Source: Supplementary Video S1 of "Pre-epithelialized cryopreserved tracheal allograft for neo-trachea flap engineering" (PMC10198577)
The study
The authors freeze donor rat tracheas, wash off the epithelium while trying to keep the cartilage cells, seed the lumen with respiratory epithelial cells (RECs) from the recipient rat strain, and test the grafts in rats.

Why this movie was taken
It documents the REC isolation step. RECs were dissociated from the tracheal mucosal lining of Lewis rats with pronase overnight (12 h) at 4°C, collected by centrifugation and resuspended in medium. No genetic modification, fluorescent marker or drug treatment is mentioned for this movie. It is a single greyscale transmitted-light view of single cells and cell clusters; pale ruled grid lines cross the field, whose spacing the paper does not give. There is no printed clock or scale bar, and the frame interval, duration and magnification are not stated. The exact time after isolation is also not stated. The file was matched to Video S1 by its number and content, as the XML gives no specific caption.

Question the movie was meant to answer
What condition are the cells and clusters in after isolation, and do they show any activity?

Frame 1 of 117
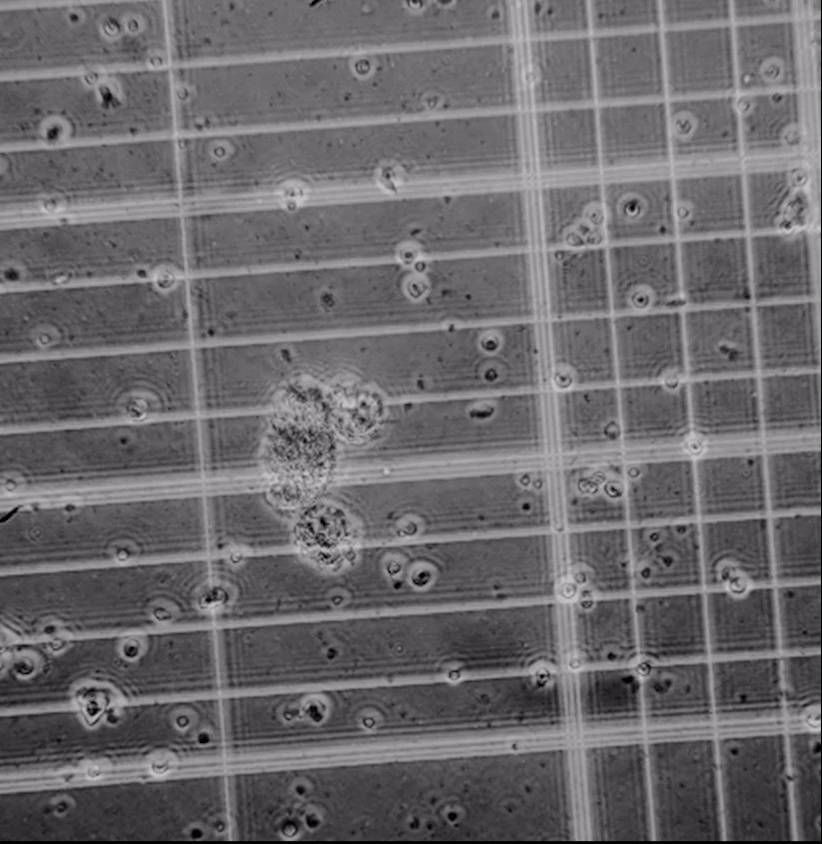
The rat airway lining is a pseudostratified sheet: ciliated cells beat in coordination to move mucus toward the throat, secretory cells supply the secretions, and basal cells anchor the layer and renew it. Overnight pronase in the cold cuts adhesion proteins between the cells and to their matrix while metabolism is slowed, so the sheet comes apart with, ideally, limited damage. The movie asks what condition these cells are in before they are used to reline a graft, and whether they remain active. Ciliary beating would be the most telling sign, since it needs ATP and an intact axoneme.

Dissociation is substantial but incomplete. Most cells are now single and rounded, as expected once epithelial cells lose their neighbours and substrate, and many keep a smooth, refractile outline. A few small groups persist, and a large lobed cluster of densely packed, granular cells remains in the central area, probably held by junctions the enzyme did not reach, although re-aggregation or sticky DNA and mucus could also hold it. Smaller dark, irregular bodies among them are probably damaged cells or fragments, but without a viability dye that is a guess. The ruled counting-chamber-like grid is simply the support. Cilia are not resolved here, and one frame cannot show beating.

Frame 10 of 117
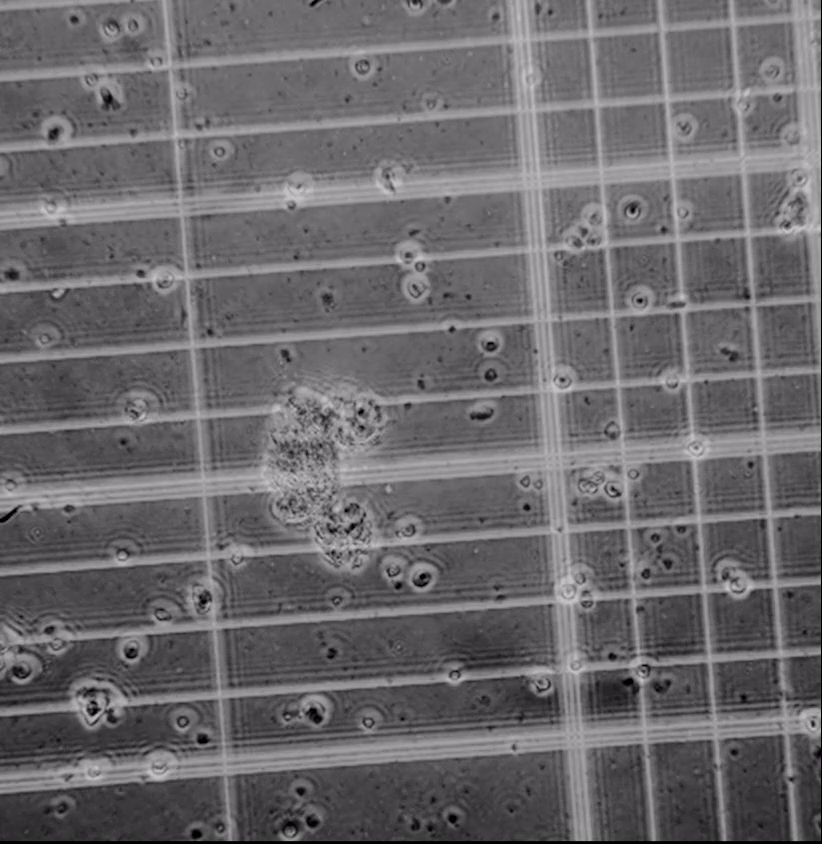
The large cell cluster is turning and shifting, probably under its own ciliary power, the first sign in this movie that some isolated cells remain active. Its middle lobe keeps the same granular texture while it moves as one piece and closes the gap to the lower lobe, so this part turns in the plane of the chamber. The lower lobe swings sideways and its granules and cell outlines are steadily replaced, as if it were rolling and exposing new faces. The lobes stay joined, so whatever holds them resists this motion.

An irregular single cell or small group below the cluster also rotates from lying crosswise to nearly upright. A faint current is present: fine specks across the chamber all drift slowly one way while most cells, probably settled on the glass, hardly move. That current could push the cluster, but it would not obviously make separate bodies spin. Freed from its basement membrane, a ciliated cell pushes itself instead of moving mucus, and uneven beating around a cluster would produce torque. The cilia themselves are still not resolved, so beating is inferred. Stillness elsewhere does not mean death: basal and secretory cells lack motile cilia.

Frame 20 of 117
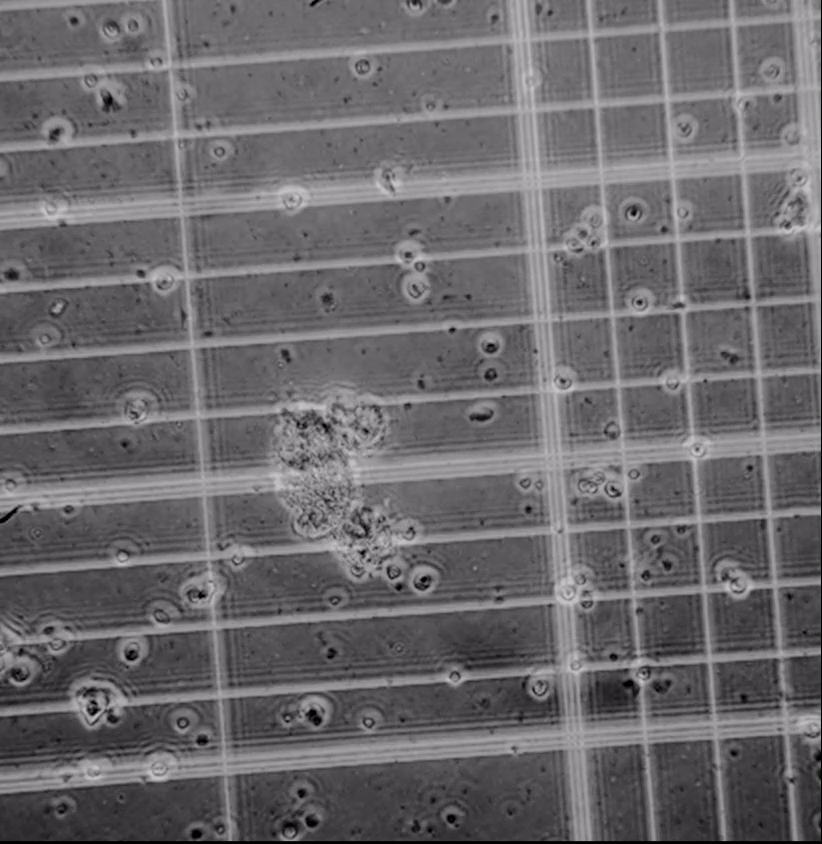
The cluster keeps turning under sustained, probably ciliary, torque. It pivots roughly about its upper lobe while its lower end swings sideways and comes up against two small single cells. Those cells hardly move, so they are probably settled on the glass and the cluster is advancing on them. Whether they will stick is not yet clear. The lobes stay joined; the middle lobe turns as a stiff piece, while the lower lobe's granular texture is rearranged as if it rolled at its junction.

The irregular body below the cluster, which had swung upright, goes on turning in the same sense until it lies crosswise again, about half a turn since frame 1. A single cell above the cluster tumbles in place and slides over a much smaller neighbour. These turns differ in rate among neighbours that stay put, so they favour cell-driven motion. The chamber is not still, however. Fine specks keep drifting one way, and a small bright elongated body near the left edge moves with them, so its travel need not be its own. Healthy airway epithelium in suspension can spin in this way: nasal explant spheroids rotate by ciliary movement, although others beat without rotating (PMC5364668). Cilia remain unresolved here, so beating is still inferred.

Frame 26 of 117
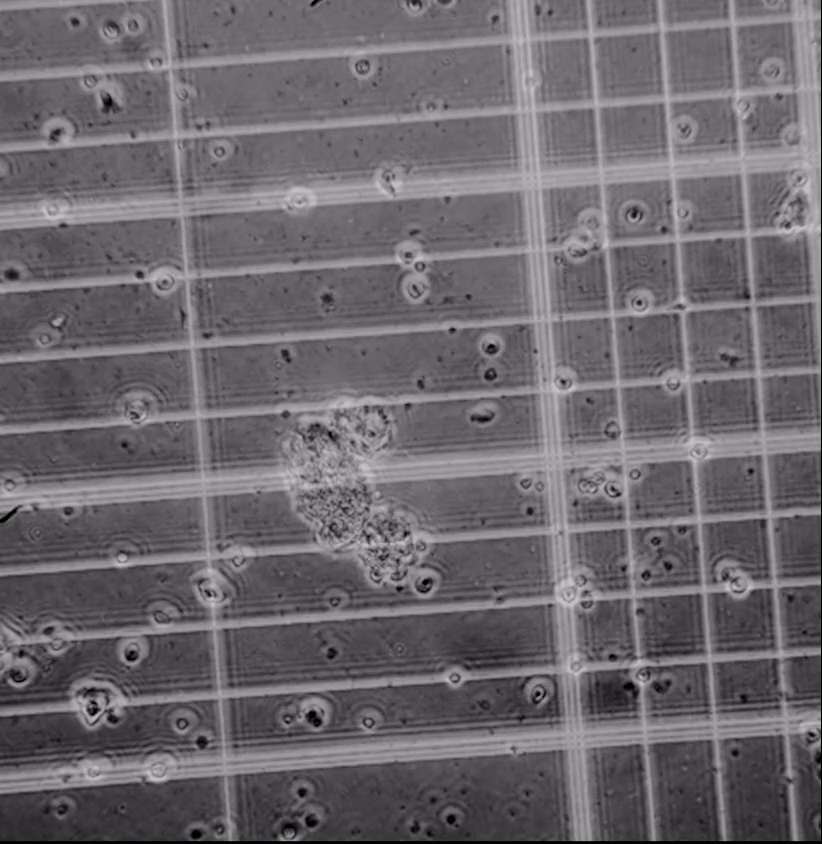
The cluster keeps turning and advancing, still probably on ciliary power, and its lower lobe runs over one small cell and up to a large round one. Much of its apparent lunge falls between two successive frames in which every drifting body also jumps, so it is a short gap in the recording rather than a burst of activity. The lower lobe travels farther than the upper lobe, so the remnant still pivots. The large round cell is displaced only slightly and probably sits on the glass. A small cell beside it becomes covered by the lobe's edge, which explains at least one of the rounded cells now distinct there. A second small cell, on the outer side, begins to move with the lobe, which could mean contact, adhesion or local flow.

The irregular body below turns again, tilting out of its crosswise position in the same sense as before. On the far side, a small multicellular group rotates and its cells overlap more. Near the left edge, the elongated body nears a round cell, but it moves at the pace and in the direction of the shared drift. The rotations, rather than the travel, are therefore the better sign that several pieces of epithelium are active.

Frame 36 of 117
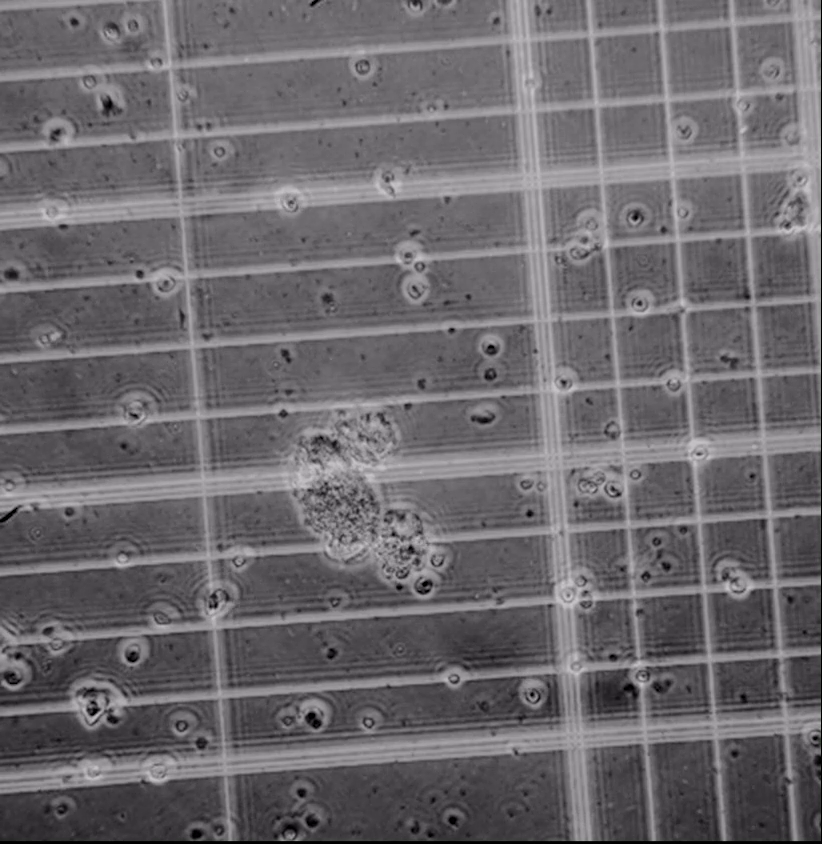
The cluster is still being turned, probably by its own cilia, but its advance is increasingly checked at the lower lobe, and its parts now move somewhat independently. Early in the interval the whole remnant shifts toward the large round cell, which barely yields. A smaller cell at the lobe's outer edge is carried or pushed ahead, then nearly stops beside that round cell. The lower lobe meanwhile turns more upright, and the notch between it and the middle lobe deepens. The middle lobe keeps its texture while the lower lobe's changes, so their junction seems to bend or twist, making the remnant less rigid than a single solid piece.

The irregular body below the cluster turns through upright in the same sense as before, and its centre moves through a small arc, as an off-centre spinner would. Near the left edge, the elongated body now overlaps the round cell it was approaching while continuing at its usual pace, so it is probably passing over or under that cell. The cell well below the lower lobe changes between elongated and rounder profiles, probably by tumbling. Most settled cells remain nearly still while suspended specks keep drifting one way, so a weak shared current and local spinning occur together.

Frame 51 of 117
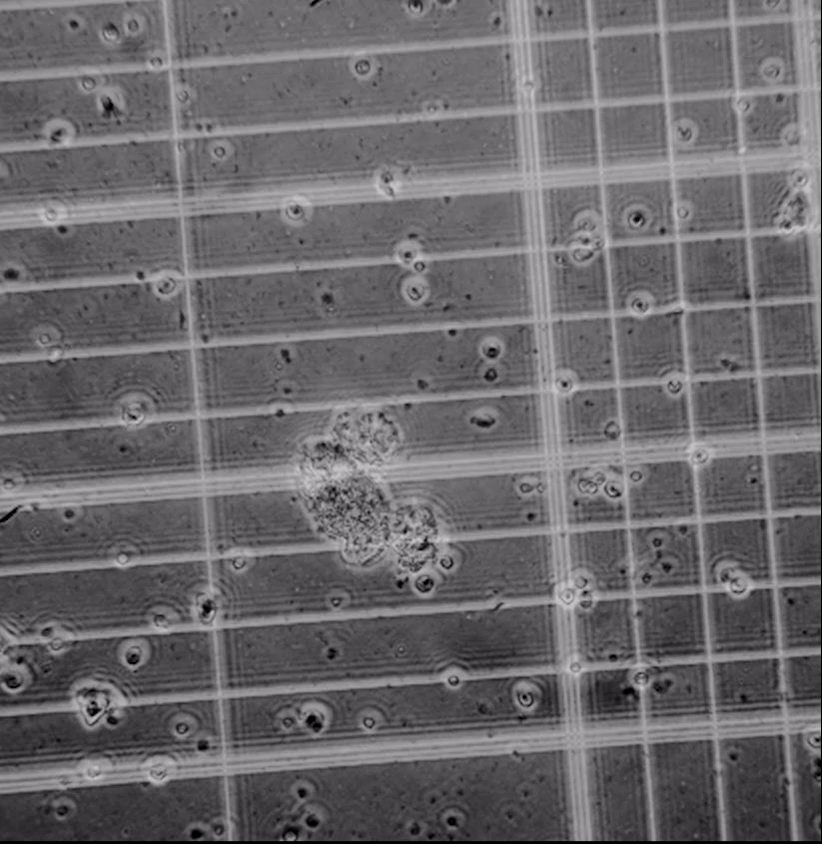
The cluster is still driven, probably by its cilia, but its lower lobe now slips along the large round cell instead of pushing into it. The middle and lower lobes swing sideways while the upper lobe barely moves, so the remnant still pivots near that end, perhaps because it touches the chamber there. The turn is slow while the lobe stays against the round cell. The lower lobe has swung past the direction in which drifting specks travel from the pivot, and now edges slightly upstream, which passive trailing in the current would not do. The round cell stays put, so any adhesion between it and the lobe is too weak to hold the lobe back or carry the cell along. A smaller cell at the leading edge moves with the lobe, pushed, loosely attached or drawn by local flow. The junction between the lobes holds.

The irregular body below the cluster passes through crosswise and comes upright again. At frame 51 it shows nearly the same view as at frame 10, so it has completed about one full turn in some 40 frames. A single cell beyond the lower lobe tumbles faster, returning to a similar view after about 15 frames. Such regular spinning at different rates fits separate ciliated cells still using ATP better than one shared current.

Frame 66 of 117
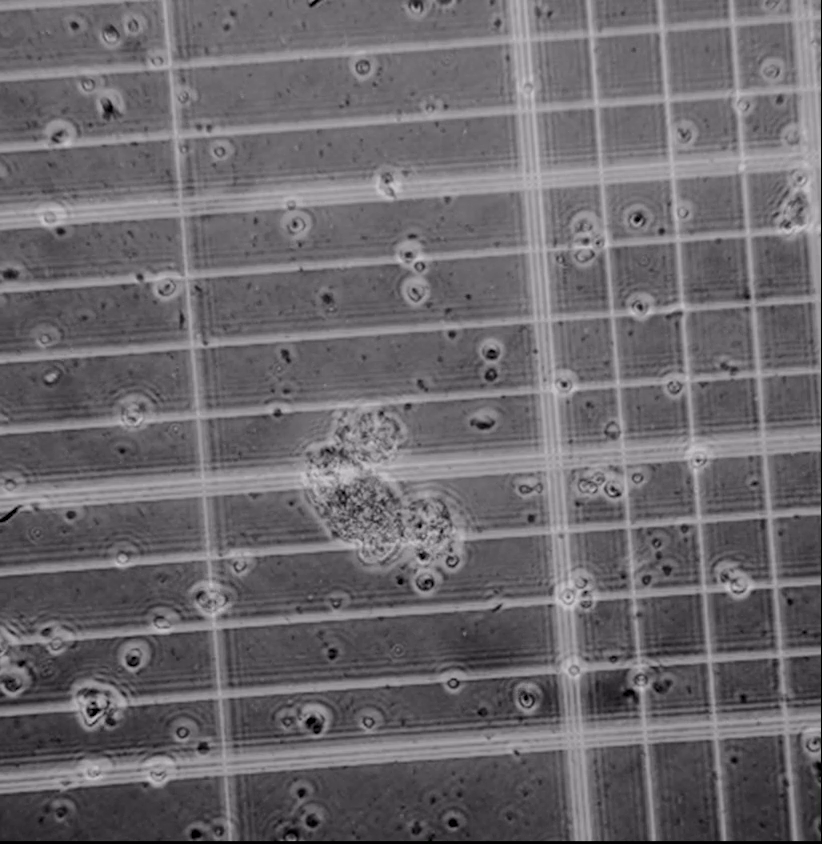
The cluster keeps turning, still probably under ciliary power, and its lower lobe has now pulled free of the large round cell. The middle and lower lobes swing sideways together while the upper lobe barely shifts, so the pivot persists. The lower lobe again moves upstream against the weak drift of suspended specks. A gap opens beside the round cell, which stays behind, so any bond between them was weak or absent. A small dark cell appears in that gap, probably the one the lobe had covered, so it too was released. Another small cell at the outer edge still travels with the lobe, fitting loose attachment or entrainment in its flow. The junctions between lobes hold again.

The irregular body left of and below the cluster turns from upright to crosswise in its usual sense, while its centre follows a small loop instead of a steady course. Above the cluster, the tumbling cell has passed over a much smaller one, which reappears on its other side. Near the left edge, the elongated body has passed the round cell and continues with the drift; as it never slowed there, the two probably did not adhere. The spinning bodies, more than the drifting one, suggest that several ciliated cells remain active.

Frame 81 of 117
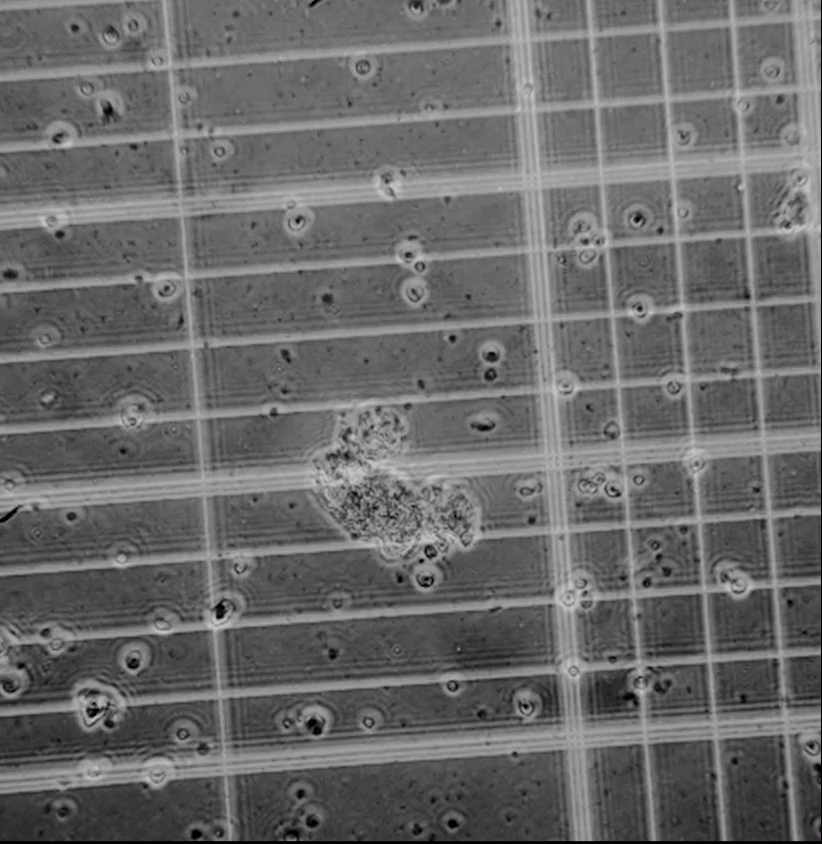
The cluster continues to turn, still probably under ciliary torque, and its middle and lower lobes sweep farther from the large round cell while the upper lobe stays near its pivot. The turn is somewhat faster than when the lower lobe pressed on that cell, as expected if contact had been a brake. The lower lobe changes from a distinct rounded profile to a broader one that blends into the middle lobe, and its dark granular areas rearrange. Rolling or bending at the junction could explain this; nothing shows new cell contacts forming. A small cell rides along at the lobe's tip, against the direction of the chamber drift, until it overlaps the edge. That makes attachment, or capture in the cluster's own ciliary flow, likelier than passive transport. The released cell stays in the gap near the round cell, so the bond differs from cell to cell.

The irregular body left of and below the cluster turns from crosswise through upright and then tilts, becoming darker and more compact. Its reorientation probably explains that contrast change better than sudden death. Near the left edge, the elongated body moves farther on with the drift. Settled cells barely move or creep the same way as that drift, so the current is real but weak, and the spinning and the upstream sweep still need local propulsion.

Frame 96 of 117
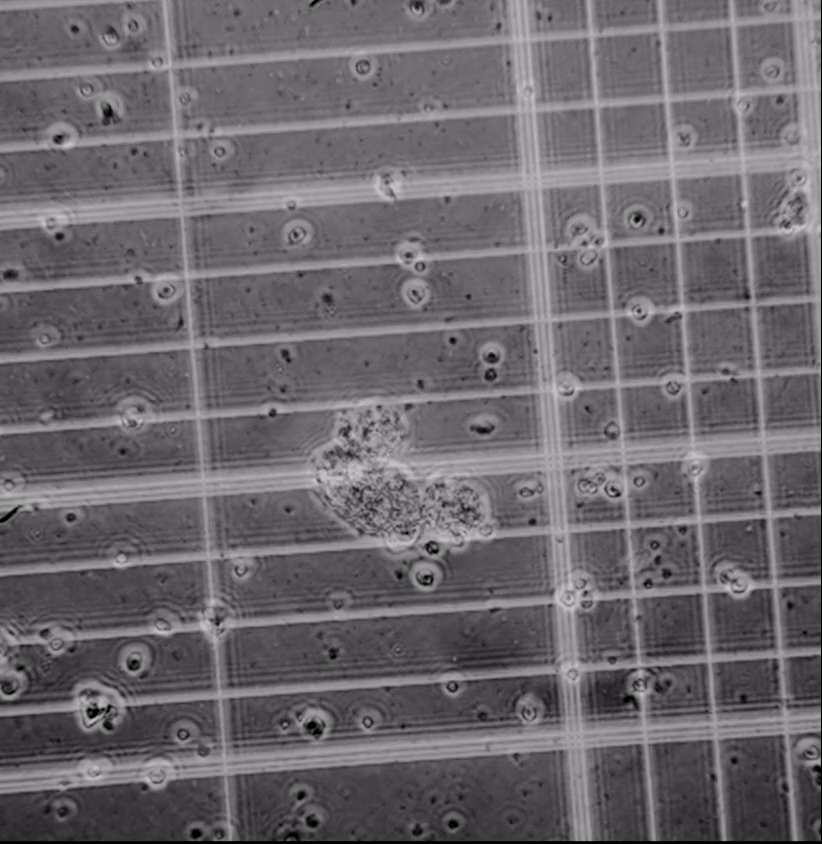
The cluster keeps turning, still probably on ciliary power, but the sweep over this interval is modest: its middle and lower lobes edge farther from the large round cell while the upper lobe remains the pivot. The lower lobe regains a rounded outline and a clear notch against the middle lobe, so the blended profile seen earlier probably came from rolling or bending, not from lobes fusing. A small round cell becomes distinct at the lobe's outer tip, most likely the one that had overlapped the edge, which favours attachment.

The irregular body left of and below the cluster turns through crosswise and comes upright once more, in its usual sense and at its usual rate. It now lies over the crossing of two bright grid lines, so its outline is hard to see. The view otherwise resembles its upright views at frames 10 and 51, so nothing suggests lysis or loss from the focal plane. Near the left edge, the elongated body continues with the drift away from the round cell it passed. The tumbling cell above the cluster moves farther from its smaller neighbour, in the same direction as the drift. Many other cells stay put or creep slightly, so vigorous motion remains local.

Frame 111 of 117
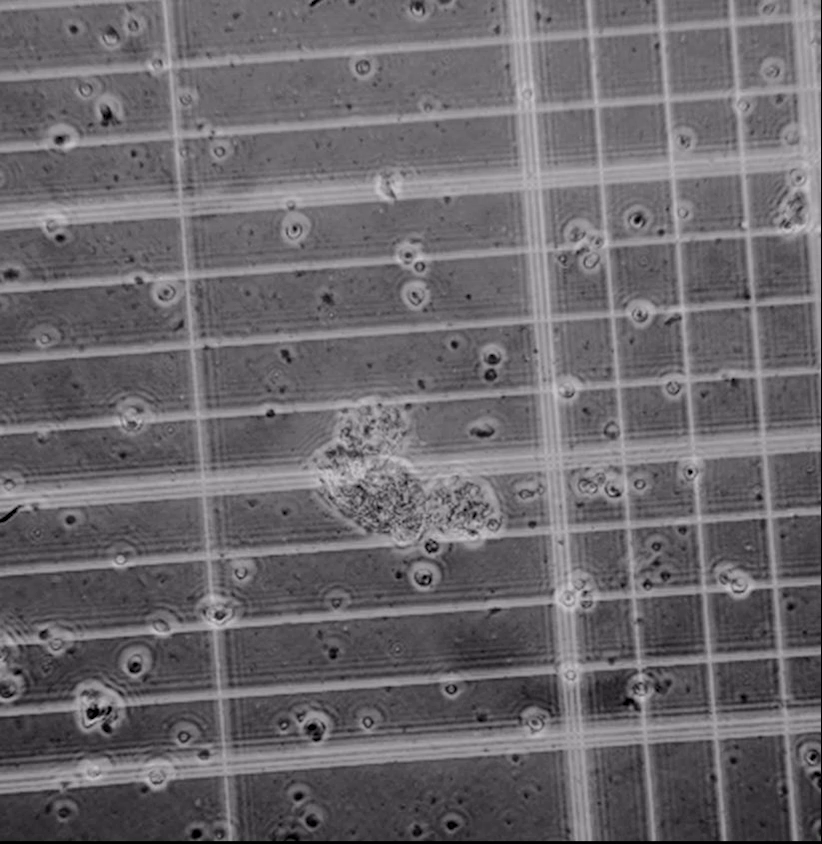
The cluster is still being turned, probably by its own cilia, around the nearly fixed upper lobe. Its lower lobe edges farther outward, and midway through the interval its sharp notch softens again as the lobe broadens into the middle one. A profile that separates and blends repeatedly fits rolling or flexing at a junction that holds. The small round cell at the outer tip travels with the lobe and now overlaps its rim, strengthening the case for attachment, though entrainment in ciliary flow remains possible.

The irregular body left of and below the cluster moves off the bright grid crossing, turns from upright to crosswise, and shows a clear outline again. It has kept the same sense and nearly the same period through more than two full turns, which fits a lopsided cell or small group with steadily beating cilia. Well below the lower lobe, a single cell still alternates between pale and dark, compact profiles while it slips slowly along with the drift, as a tumbling cell would. Most others stay put or creep, so obvious spinning remains confined to a minority, with cilia still inferred and overall viability unmeasured.

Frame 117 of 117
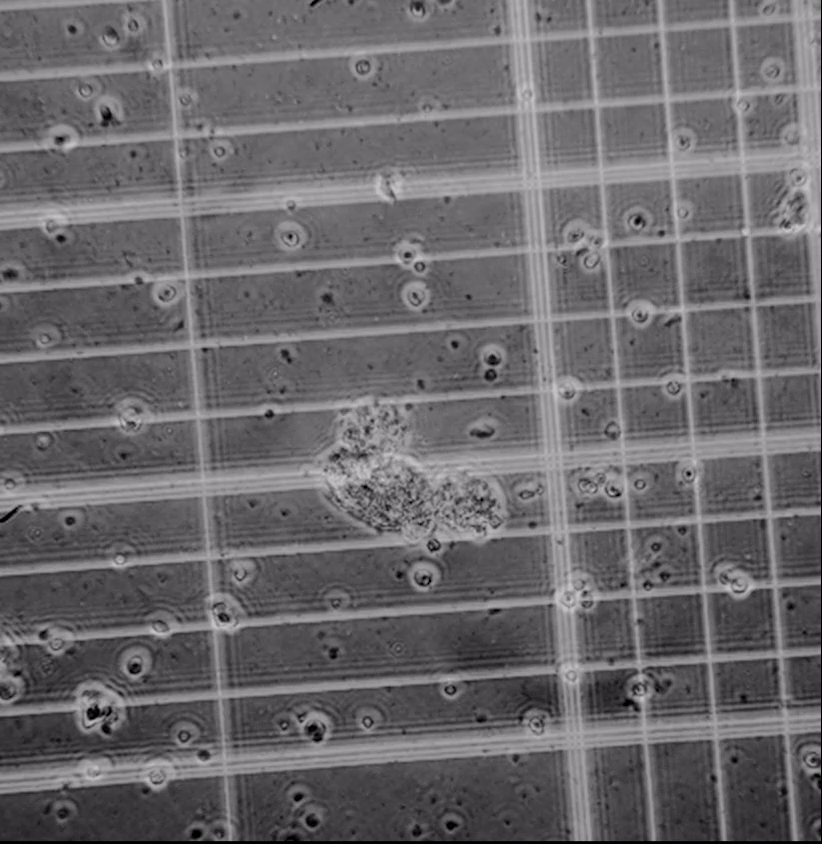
The cluster is still being turned, probably by its own cilia, at the end of the movie. The middle and lower lobes edge slightly farther around the nearly fixed upper lobe, and the lower lobe again blends into its neighbour without separating. The small round cell at the outer tip stays with the lobe as its outline merges with the rim, which fits loose attachment, though entrainment remains possible.

The irregular body left of and below the cluster swings from crosswise toward upright once more, turning steadily. This repeated reorientation fits a cell or small group with working cilia better than passive settling. Above the cluster, the single cell moves a little farther from its smaller neighbour, while most others stay put.

Isolation therefore probably left at least some ciliated cells with ATP and functioning axonemes, and one remnant of epithelium cohesive. The movie cannot show what fraction is viable, nor whether these cells can attach and reline a graft.

